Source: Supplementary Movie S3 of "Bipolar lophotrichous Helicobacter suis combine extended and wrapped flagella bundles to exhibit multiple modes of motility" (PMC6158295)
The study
H. suis is a stomach bacterium of pigs and humans with a tightly coiled, helical body and a tuft of 4–10 sheathed flagella at each end. The authors film live, unlabelled bacteria in culture broth and in porcine gastric mucin (PGM) to study how the two flagellar bundles are used in swimming, and compare the observations with a numerical model.

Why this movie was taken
It is part of the high-magnification imaging of single cells. It shows one bacterium in a micro-channel formed in 15 mg/ml PGM at pH 6, a setting that allowed a higher frame rate and a longer recording than usual. Phase contrast, 100X lens, no fluorescent marker, single panel, room temperature. The paper says only one flagellar bundle is visible in this bacterium; the mucin background is uneven. Because the body is helical, its 2D outline changes as it rotates. Recorded at 343 fps, displayed at 30 fps; the printed clock runs from 0.00 to about 2.02 s (the text mentions a recording of about 14 s, so this is probably an excerpt). Scale bar 5 µm.

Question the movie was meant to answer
What do the cell body and the visible flagellar bundle do while the bacterium moves in the channel?

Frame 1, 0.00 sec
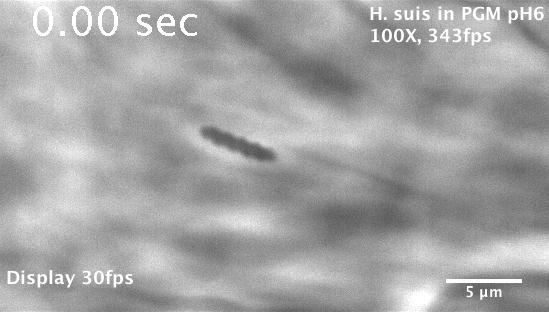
This is a single *Helicobacter suis*, a stomach bacterium that must swim through mucus. Its rigid, coiled body is about 5 µm long here, and the scalloped edges are the helical turns seen in projection. Each pole normally carries a tuft of 4–10 sheathed flagella. In related bacteria, ion-driven motors in the envelope turn such filaments; when they bundle, the bundle rotates one way and the body counter-rotates to balance the torque. A bundle can trail its pole and push, or fold back around the body at the leading pole, and motor reversal can change the swimming direction. The coiled body may add some corkscrew thrust of its own.

The medium is 15 mg/ml gastric mucin at pH 6. In other work, this mucin gels at low pH but stays a viscous solution nearer neutral, so the cell probably sits in a fluid path bounded by denser mucin, which would account for the uneven background. The movie asks how body and bundle move together there.

At 0.00 s the cell lies straight, apparently along the grain of the surrounding mucin. I cannot identify a bundle at either pole with confidence; the faint streak beyond one end could be flagella or mucin. One still image shows neither rotation nor swimming direction.

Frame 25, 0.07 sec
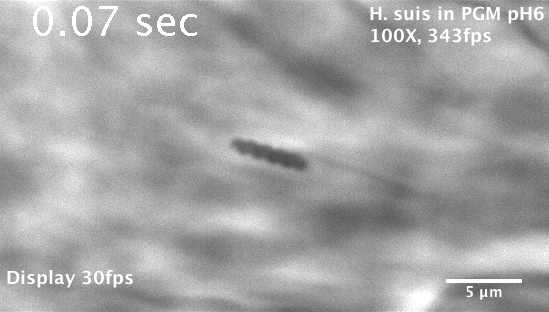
The bacterium is swimming, advancing about 2 µm along its long axis in 0.07 s, or roughly 30 µm/s. It keeps the same pole in front and neither stops nor reverses. At this scale viscosity stops a cell almost instantly, so steady progress suggests that its flagellar motors are driving it throughout.

The stiff helical body rolls as it goes: its scallops travel rearward along the body by about two helical turns here, so it turns roughly 30 times per second, probably counter-rotating against a flagellar bundle. The long axis also rocks, easing from about 20° to 12° and back to 19° within 0.06 s. That is slower than the roll, so rocking is not simply one wobble per turn; an off-axis push from a rotating bundle could set it instead.

The faint streak ahead stays fixed in the mucin as the cell closes on it, so it is more likely a mucin strand or channel edge than flagella. The cell heads along it, consistent with guidance by the channel. No filament stands out beyond either pole, so I cannot yet tell whether a trailing bundle pushes the cell or a wrapped one drives it.

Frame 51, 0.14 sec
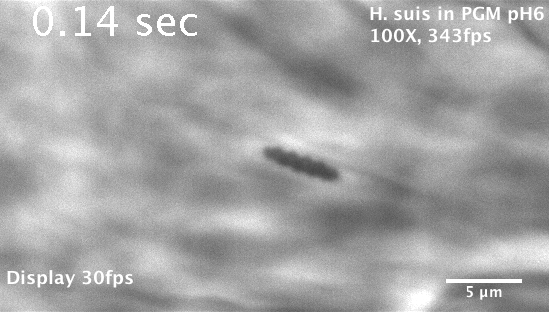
The bacterium keeps swimming steadily in the same direction, covering another 2 µm or so at about 30 µm/s, with no stop or reversal. The unchanged speed suggests that motor output and the drag from the surrounding fluid are both roughly constant. Its path still follows the fixed strand ahead, and the leading pole now lies alongside part of it. The strand does not advance with the cell, which strengthens the case for mucin or a channel edge over flagella.

The body keeps rolling at about 31 turns per second in the same sense, its scallops still moving rearward, while its axis swings only once, by about 6-7°, shallowest near 0.08 s and steepest by 0.13-0.14 s. Each roll carries the cell about 0.9 µm, close to the 1 µm spacing of its scallops, so the coil moves through the fluid almost like a screw with little slip. That does not show whether the coil or the flagella supply the thrust. No filament extends beyond either pole, so a bundle folded against the body is possible, but pushing by a blurred or out-of-focus bundle also remains open.

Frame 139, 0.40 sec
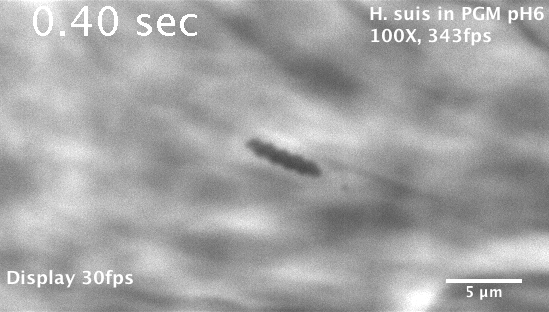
The bacterium reverses without turning its body, and a flagellar bundle swings out behind it. Its advance slows from about 0.15 s and ends near 0.23 s. It then drifts back at roughly 10 µm/s and accelerates after about 0.33 s to some 25-30 µm/s, ending more than 1 µm behind its 0.14 s position.

The body's roll shows the motors switching. It falls to about 5 turns per second after 0.14 s, reverses sense near 0.23 s, and reaches about 35 turns per second in the new sense by 0.35-0.40 s. Contact with denser mucin would not reverse the roll.

The pole that had been leading tapers from about 0.27 s, and a curved filament emerges from it near 0.34 s. By 0.38 s it is a wavy bundle reaching about 2.5 µm behind what is now the trailing pole; the faint dark spot near that pole at 0.40 s is one of its bends. The cell speeds up as it extends, so this bundle is now pushing. Nothing projected from this pole while it led, which fits a bundle unwrapping from the body, though the wrapped state itself is not resolved. The axis tilts to about 29° near 0.36 s, just as the bundle swings out off-axis. The strand stays put as the cell retreats.

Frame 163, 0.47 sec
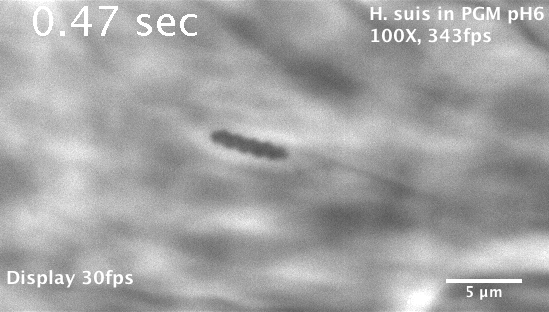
The bacterium has settled into its reverse run, pushed by the bundle behind it, at 30-35 µm/s. It covers about 2.3 µm with the same pole leading, so the transition is over and thrust is again roughly constant.

The body axis rocks between about 14° and 26°, steep near 0.405 and 0.45 s and shallow near 0.43 and 0.47 s, about 21 times per second. The bundle sweeps from one side of the axis to the other at the same rate, and bends pass along it away from the cell, as expected for a rotating helical propeller seen side-on. The rocking therefore follows the bundle, whose off-axis push probably swings the body.

The body rolls faster than it rocks: its scallops pass at about 45 turns per second, moving rearward. The cell gains about 0.7 µm per roll, less than the roughly 1 µm spacing of its scallops, so the coil slips in the fluid, and this ratio cannot show how much of the thrust comes from the body. The faint spot that follows the trailing pole is a bend of this bundle crossing into clearer view.

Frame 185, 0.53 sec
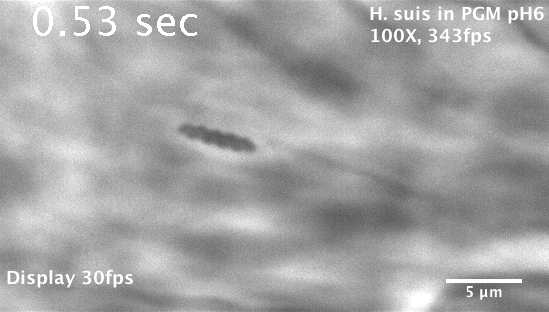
The bacterium continues its reverse run at a steady rate, covering another 2.2 µm at about 34 µm/s with the same pole in front. Net thrust is therefore holding up well after the reversal.

The body completes one clear rocking cycle, from about 9° at 0.48 s to 27° near 0.50 s and back to 9° by 0.52 s. Its poles swing to opposite sides of the path, so the cell wobbles about its middle rather than steering. The bundle behind the trailing pole goes through one sweep in the same time, lying to one side of the axis when the body is steep and to the other when it is shallow, so its off-axis push probably drives this 18° wobble. Meanwhile the body rolls about 56 times per second, more than two turns per rocking cycle, and gains only about 0.6 µm per roll.

The faint patch behind the trailing pole at 0.53 s is part of this wavy bundle: it moves with the cell, while the fixed mucin strand behind it does not. The bundle at this pole is therefore extended and pushing, not wrapped.

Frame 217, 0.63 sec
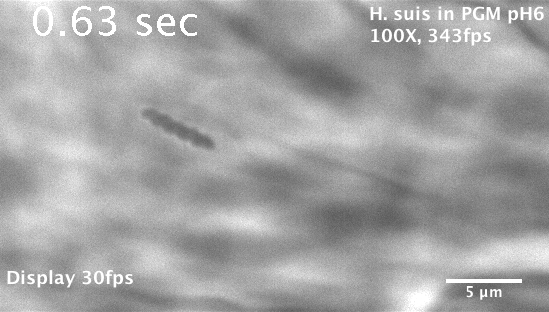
The bacterium keeps up its reverse run but is slowing by the end, covering about 2.6 µm in 0.10 s (about 27 µm/s on average, down from 34) with the same pole leading.

The roll shows why. The body turns about 60 times per second until roughly 0.60 s, then its scallops almost stop shifting by 0.62-0.63 s. The torque turning the body has therefore dropped, so the slowing is more likely a change in the motors than thicker mucin, though the body is fainter here and its roll harder to read. Before that drop each roll gained only about 0.5 µm, half the scallop spacing.

The axis still rocks, steep (27-30°) near 0.54, 0.585 and 0.63 s and shallow (9-10°) near 0.57 and 0.61 s, at about 22 cycles per second. The bundle behind the trailing pole keeps sweeping from side to side in step with it, now clear of the fixed strand, so it is still extended and moving after the roll has faded. A bundle whose motion outlasts the body's roll again suggests that the rocking belongs to the bundle rather than to the roll.

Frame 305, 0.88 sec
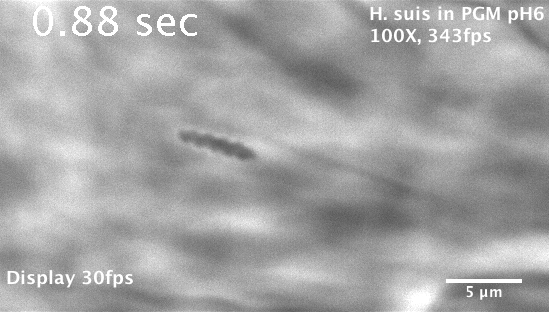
The bacterium reverses a second time, again without turning its body, and its bundle folds back over the body at the pole that now leads. The cell gains only about 0.4 µm more by 0.65 s, stands nearly still to about 0.72 s, creeps back at under 10 µm/s until about 0.79 s, then swims at 25-30 µm/s.

The roll stays near zero until about 0.74 s, then resumes in the opposite sense, about 15 turns per second near 0.8 s and 24 by 0.85 s. The motors have therefore probably switched. The slow phase lasts about 0.15 s.

The bundle fades from about 0.66 s while the cell stalls. At 0.77-0.80 s it bends sharply sideways at its base, and from about 0.81 to 0.845 s it lies as a dark band along one flank of the front half of the body, before merging with the body's outline. The body tilts to about 35° during this, and the cell gains speed as the fold is completed. This is the clearest sign that the bundle wraps: it was pushing from behind, and as the same pole takes the lead it turns back against the body instead of projecting ahead. Once against the body its filaments cannot be followed.

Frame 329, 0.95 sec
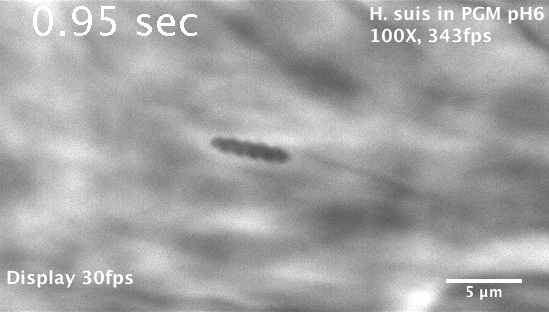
The bacterium has completed its second reversal and is swimming steadily again in its original direction. It covers about 2.2 µm in 0.07 s (roughly 31 µm/s), close to its first-run speed, so the motors deliver similar net propulsion whichever pole leads.

The body rolls about 37 times per second, in the original sense and more slowly than the 45-60 of the reverse run, and gains about 0.8 µm per roll. The axis swings once, from about 17° at 0.88 s to 9° near 0.90 s, 16° near 0.93 s and 10° at 0.95 s. The wobble, about 8°, resembles the first run and is much narrower than the 12-20° of the reverse run.

No filament projects from either pole, although the same bundle stood out clearly when it trailed. With the fold-back just seen, this argues that it now lies against the body, where its push would stay close to the axis; that would explain the narrower wobble. The body also looks thicker and darker by 0.93-0.95 s, but it was just as dark when it passed this place in reverse, so that is focus along the channel rather than the bundle.

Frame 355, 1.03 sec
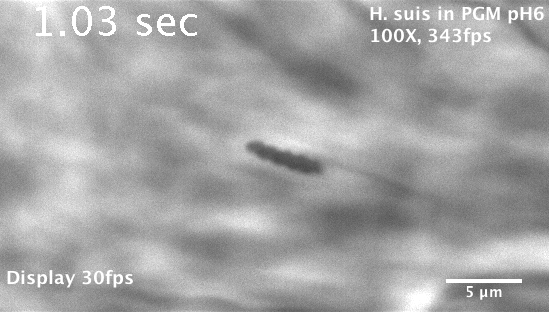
The bacterium keeps swimming in its original direction, covering about 2.2 µm at roughly 29 µm/s with no pause, so the motors seem to be delivering steady thrust after the second reversal.

The body rolls about 29 times per second and gains about 1 µm per roll, close to its scallop spacing. The axis steepens from about 10° to 18° near 0.98 s, eases to about 14° by 1.01 s and steepens again by 1.03 s, so the rocking stays narrow (under 10°) and again slower than the roll.

The body stays dark here, as it did when it crossed the same stretch in reverse, so darkness alone says little. The edges are more telling: beside the leading pole both flanks are slightly darker than when that pole trailed here, whereas the flanks at the rear are not. A bundle wrapped back over the leading part of the body would do this. The difference is small, and no separate filament is resolved. Nothing trails the rear pole or projects ahead, and the streak ahead stays fixed as the cell closes on it, so it still reads as mucin.

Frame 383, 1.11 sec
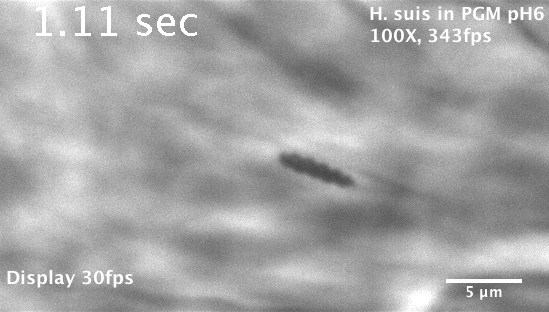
The bacterium keeps swimming steadily in its original direction, covering about 2.3 µm at roughly 29 µm/s with no pause, so net thrust remains nearly constant.

What changes is the wobble: the body axis stays within about 19-20° and closely follows the direction of travel, although the body is still rolling about 22 times per second, its scallops moving rearward. Rolling by itself therefore does not make this cell rock. Thrust may be acting closer to the body axis, as a wrapped bundle would allow, or the channel may be steadying the cell. The roll has slowed from about 29 turns per second while speed has held, so each roll now gains about 1.3 µm, more than the 1 µm scallop spacing. A corkscrewing body alone should not exceed its own pitch, so here the flagella probably supply part of the thrust.

By 1.09-1.11 s the leading end looks slimmer, but it was equally faint here in reverse, so this is focus. The fixed strand now passes beside the leading pole rather than joining it, further support for mucin or a channel edge. No filament projects from either pole.

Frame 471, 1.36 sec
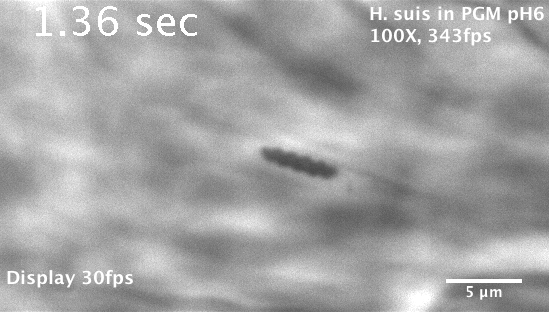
The bacterium reverses a third time without turning its body, and the bundle swings out again from the pole that had been leading. The cell advances about 1.2 µm more by 1.17 s, nearly stalls for about 0.13 s while drifting back about 0.3 µm, then accelerates from 1.30 s to over 30 µm/s by 1.36 s, ending about 2.4 µm behind its furthest point.

The order of events points to motor switching rather than obstruction. The roll slows, stops near 1.21 s and resumes in the opposite sense, averaging about 20 turns per second by 1.22-1.28 s, while the cell is hardly moving. Only then does the bundle appear: the tapered pole grows a curved filament from about 1.30 s, which swings out to one side by 1.33 s and trails by 1.35 s. Speed jumps as it extends, so the extended bundle, not the rolling body alone, restores fast swimming.

The axis is steady at 16-17° through the stall, then jumps to 27° at 1.34 s as the bundle swings out. This repeats the first reversal and suggests that the off-axis bundle causes the tilt. The faint spot at 1.36 s is a bend in the filament. The two complete runs between reversals each lasted about 0.3-0.35 s. The strand stays fixed as the cell leaves it.

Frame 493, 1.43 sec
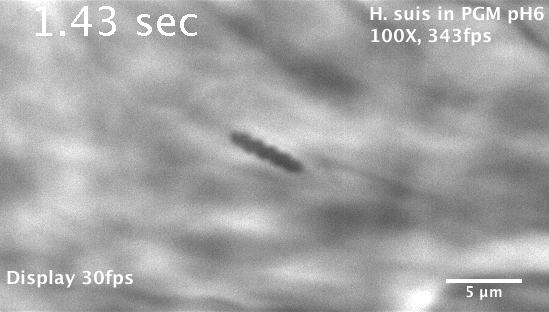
The bacterium has settled into its second reverse run, swimming steadily at about 35 µm/s (2.2 µm) with the same pole leading and the bundle trailing.

The body axis steepens from about 17° to 27° near 1.38 s, eases to 15° by 1.41 s and returns to 26° by 1.425 s, about 22 cycles per second. The bundle, a wavy filament reaching roughly 2-2.5 µm behind the trailing pole, sweeps from one side of the axis to the other and back once per rocking cycle, as in the first reverse run. The faint spot that seemed to vanish and reappear is a bend of this filament, seen best as it crosses the plane of focus. Its off-axis position probably drives the wobble.

The body rolls about 44 times per second, twice per rocking cycle, and gains about 0.8 µm per roll, less than its scallop spacing. This matches the start of the first reverse run in speed, roll and rocking, so the extended state is reproducible: the same bundle, pushing from the same pole.

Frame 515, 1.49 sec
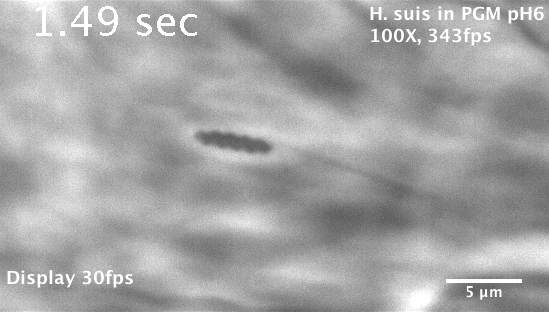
The bacterium continues its second reverse run with the same pole leading, covering about 2.2 µm at an average of 34 µm/s. Small differences in apparent speed within the interval come with the wobble, which shifts the apparent centre of a coiled body, so motor output need not have changed.

The body axis eases from about 26° to 11° at 1.45 s, returns to 26° near 1.47 s and falls to 9° at 1.49 s, so the wobble has widened to 15-17°, close to the first reverse run. The bundle completes one sweep across the axis in each cycle, to one side when the body is steep and to the other when it is shallow, which keeps the rocking tied to the bundle.

The body itself rolls about 53 times per second, faster than at the start of this run, with the cell gaining about 0.6 µm per roll. The roll also quickened as the first reverse run went on. Faster roll without faster swimming suggests that more of the rotation slips, perhaps in thinner fluid at this part of the channel, although a change in motor torque is also possible. The trailing bundle stays visible throughout and moves with the cell past the fixed strand.

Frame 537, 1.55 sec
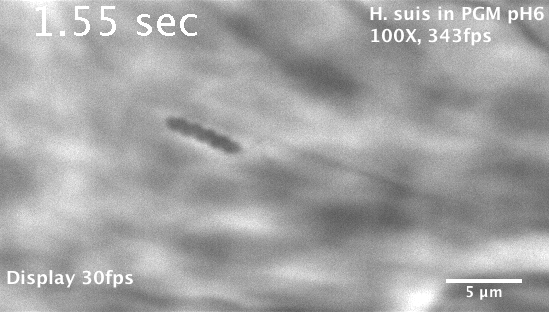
The bacterium keeps swimming in its second reverse run, covering about 2 µm at roughly 33 µm/s with the same pole leading and no pause. Net thrust is therefore holding steady.

The body axis steepens from about 9° to 27° near 1.51 s, eases to about 8° at 1.54 s and is back above 20° by 1.55 s. The bundle behind the trailing pole repeats its sweep in step: a wavy filament lies to one side of the axis in the steep phase, crosses over when the body is shallow, and is back by 1.55 s. This regular repeat, with the filament carried along by the cell, shows a rotating, trailing bundle that pushes.

The body rolls about 58 times per second, the fastest of this run, and gains just under 0.6 µm per roll, well below its scallop spacing. Over two full reverse runs the body has therefore turned more than twice for each sweep of the bundle. If the sweep is the bundle's rotation, the slender, tightly coiled body meets less resistance to turning than the wide bundle does.

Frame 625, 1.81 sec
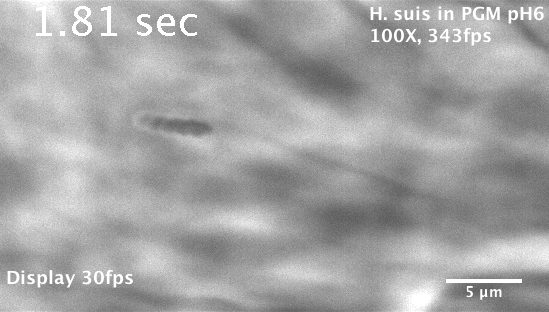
The bacterium ends its second reverse run and stalls, and by 1.81 s it has hardly begun to move back. It slows from about 20 µm/s just after 1.55 s to under 10 µm/s by 1.65 s, gaining roughly 2 µm in all, then makes almost no net progress for over 0.1 s. The run lasted about 0.3-0.35 s, like the earlier ones.

The body's roll winds down with it, from about 35 turns per second to 27 and then 12, stops near 1.74 s, and resumes in the opposite sense at about 17 turns per second while the cell still goes nowhere. The motors have therefore probably switched before the cell turns back; denser mucin ahead would not reverse the roll.

The bundle keeps sweeping during the slowdown, more slowly and to wider angles, and the body rocks with it, between about 8° and 32° roughly 16 times per second. The bundle is last seen near 1.75 s, and the wide rocking stops at the same time, so the two again go together. I cannot see where the bundle goes, although folding against the body would fit the earlier reversal.

By 1.81 s the front pole looks faint and haloed and the rear half thick and dark, so the body has probably tipped out of focus.

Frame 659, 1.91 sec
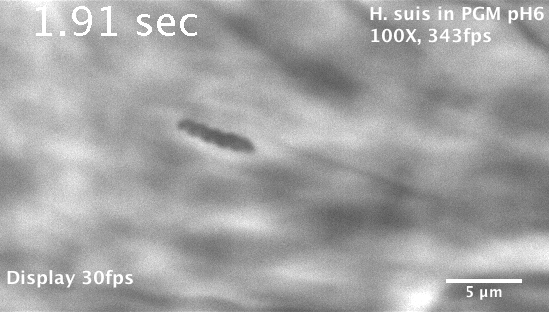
The bacterium reverses a fourth time, again without turning its body, and sets off in its original direction, so denser mucin is unlikely to have been holding it at 1.81 s. It covers about 2.5-3 µm in 0.10 s, already moving near 30 µm/s by 1.84 s and perhaps slower after 1.88 s. The body had already begun rolling in this sense during the stall, and the roll now climbs to about 30 turns per second, so swimming follows the switch in rotation.

The body axis tilts from nearly level near 1.82 s to about 15° by 1.86 s and 18-19° by 1.90-1.91 s, coming into line with its path. The wide rocking of the reverse run is gone.

The faint rear pole regains contrast by 1.84 s, favouring focus as the cause of its fading. No filament trails that pole, and none projects ahead of the leading pole, where the bundle was clear while it trailed. A bundle that simply pulled from the front should still show there, so it has probably folded back against the body, as it was seen to do at the second reversal; here the fold itself is not visible.

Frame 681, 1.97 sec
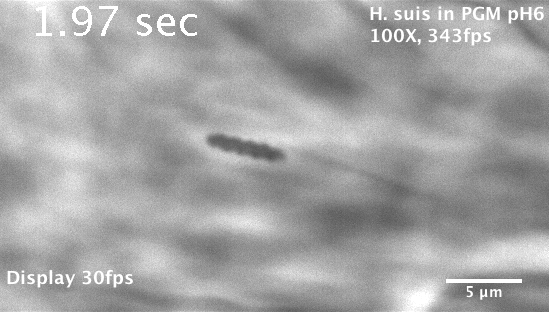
The bacterium has settled into a steady run in its original direction, covering about 2.1 µm at roughly 33 µm/s with no pause. The possible slowing after 1.88 s did not persist, so thrust has recovered fully from the fourth reversal.

The body rolls about 43 times per second, its scallops moving rearward, and gains about 0.75 µm per roll. It rocks more slowly: the axis eases from about 18° to 14° near 1.92-1.93 s, steepens to 21° by 1.945 s and falls to 13° at 1.97 s, about 20 cycles per second. In the reverse runs this rate matched the sweep of the visible bundle, so the weaker rocking here may be the mark of the same bundle turning close to the body.

The 6-8° wobble is as narrow as in earlier runs this way, against 10-20° in reverse, and no filament extends from either pole. Both differences recur with swimming direction, as expected if one bundle alternates between wrapping the body from the front and extending behind to push. The wrapped filaments are not resolved during the run.

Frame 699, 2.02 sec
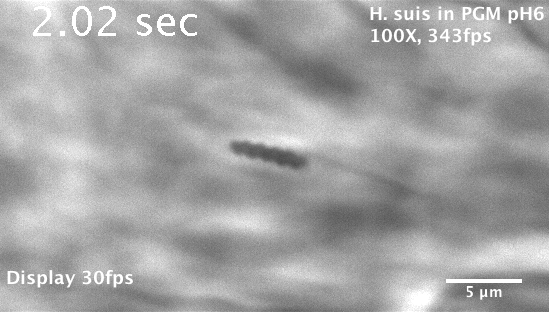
The bacterium is still in its original-direction run as the excerpt ends, covering about 1.5 µm in 0.05 s (roughly 28-30 µm/s) with no sign of a fifth reversal. The body rolls about 27-30 times per second and gains about 1 µm per roll, close to its scallop spacing, while its axis steepens smoothly from about 13° to 18° by 2.00 s and returns to about 13°.

No filament extends from either pole, and the strand ahead stays fixed as the cell closes on it. The wobble is again narrow; the first run rocked by 7-8°, below the narrowest reverse-run wobble of about 10°.

Across four reversals the cell kept its body orientation and regained similar speeds both ways. Each time, the body's roll changed sense. One bundle alternates between pushing from behind, where it was seen as a sweeping helical filament in both reverse runs, and lying back against the body from the front. The fold was seen at the second reversal and the extension at the first and third; the wrapped filaments themselves were never resolved in a run.

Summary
A single *H. suis* swam back and forth along its own axis in a mucin channel without turning its body. It ran at about 30 µm/s until slowing near 0.15-0.23 s, then reversed and swam the opposite way from about 0.33 to 0.62 s. It returned to its first direction (about 0.80-1.16 s), reversed again (about 1.30-1.63 s), and set off once more in the first direction after 1.81 s. Each reversal passed through a slow phase of about 0.15 s, then recovered to 25-35 µm/s.

The stiff helical body rolled throughout the runs, about 22-43 turns per second in the original direction and 45-60 in reverse, and its roll changed sense at each reversal (near 0.23, 0.7, 1.21 and 1.74 s). The motors therefore probably switched rotation. A flagellar bundle extended from one pole and swept behind the cell in both reverse runs, then folded away when that pole led. The strand ahead stayed fixed, so it is probably mucin or a channel edge that may guide the path.

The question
The movie answers most of it. The body rolls, keeps its orientation and reverses four times (0.14-0.40, 0.63-0.88, 1.11-1.36 and 1.55-1.91 s), swimming at similar speed either way. The visible bundle is a wavy filament reaching about 2.5 µm behind the trailing pole in reverse runs (about 0.34-0.66 and 1.31-1.75 s), with bends passing away from the cell, so it pushes. It emerges from the pole at 0.34 and 1.30 s, about 0.1 s after the roll has changed sense, and fast swimming resumes as it extends. At the second reversal it bends back at its base (0.77-0.80 s) and lies along the flank of the leading half (0.81-0.845 s). In original-direction runs no filament projects from either pole, and the flanks beside the leading pole are slightly darker (clearest near 0.95-1.03 s), which supports wrapping. Wrapped filaments were not resolved during a run, the fourth fold was not seen, and the bundle at the other pole was never visible. In the related *Campylobacter jejuni*, the leading filament wraps the body and unwraps when the motor reverses (PMC7332011).

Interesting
1. The three complete runs each lasted about 0.3-0.35 s. Switching may be regularly timed, or the channel may limit each run. Confidence is low with three runs. Run lengths from the full recording, in channels of different lengths and in chemotaxis (*cheY*) mutants, would separate these.

2. The body wobbled more in reverse runs (10-20°) than in original-direction runs (mostly 5-8°, and almost none at 1.03-1.11 s). Wide rocking began within about 0.03 s of the bundle swinging out (0.36 and 1.34 s), ran in step with its sweep, and stopped when it was lost near 1.75 s. Confidence is high for the difference and moderate that the off-axis bundle causes it. Fluorescently labelled flagella filmed at high speed, with body tracking, would test it.

3. In reverse runs the body rolled two to nearly three times for each sweep of the bundle (about 22 per second), the opposite of the usual picture of a fast bundle and slow body. The slender coil may turn more easily than the wide bundle in mucin. Confidence is moderate for the rates and low for the cause. Labelled flagella would show whether the sweep is the bundle's full rotation.

4. Advance per roll was about 0.8-1.3 µm in the original direction but 0.5-0.8 µm in reverse, against a scallop spacing of about 1 µm. The coil slips more when the bundle pushes from behind. These ratios alone do not divide thrust between coil and flagella, but near 1.16-1.29 s the body rolled in the new sense with almost no progress until the bundle extended, which suggests that the bundle supplies most of it. Confidence is moderate; straighter-bodied mutants would test the coil's share.

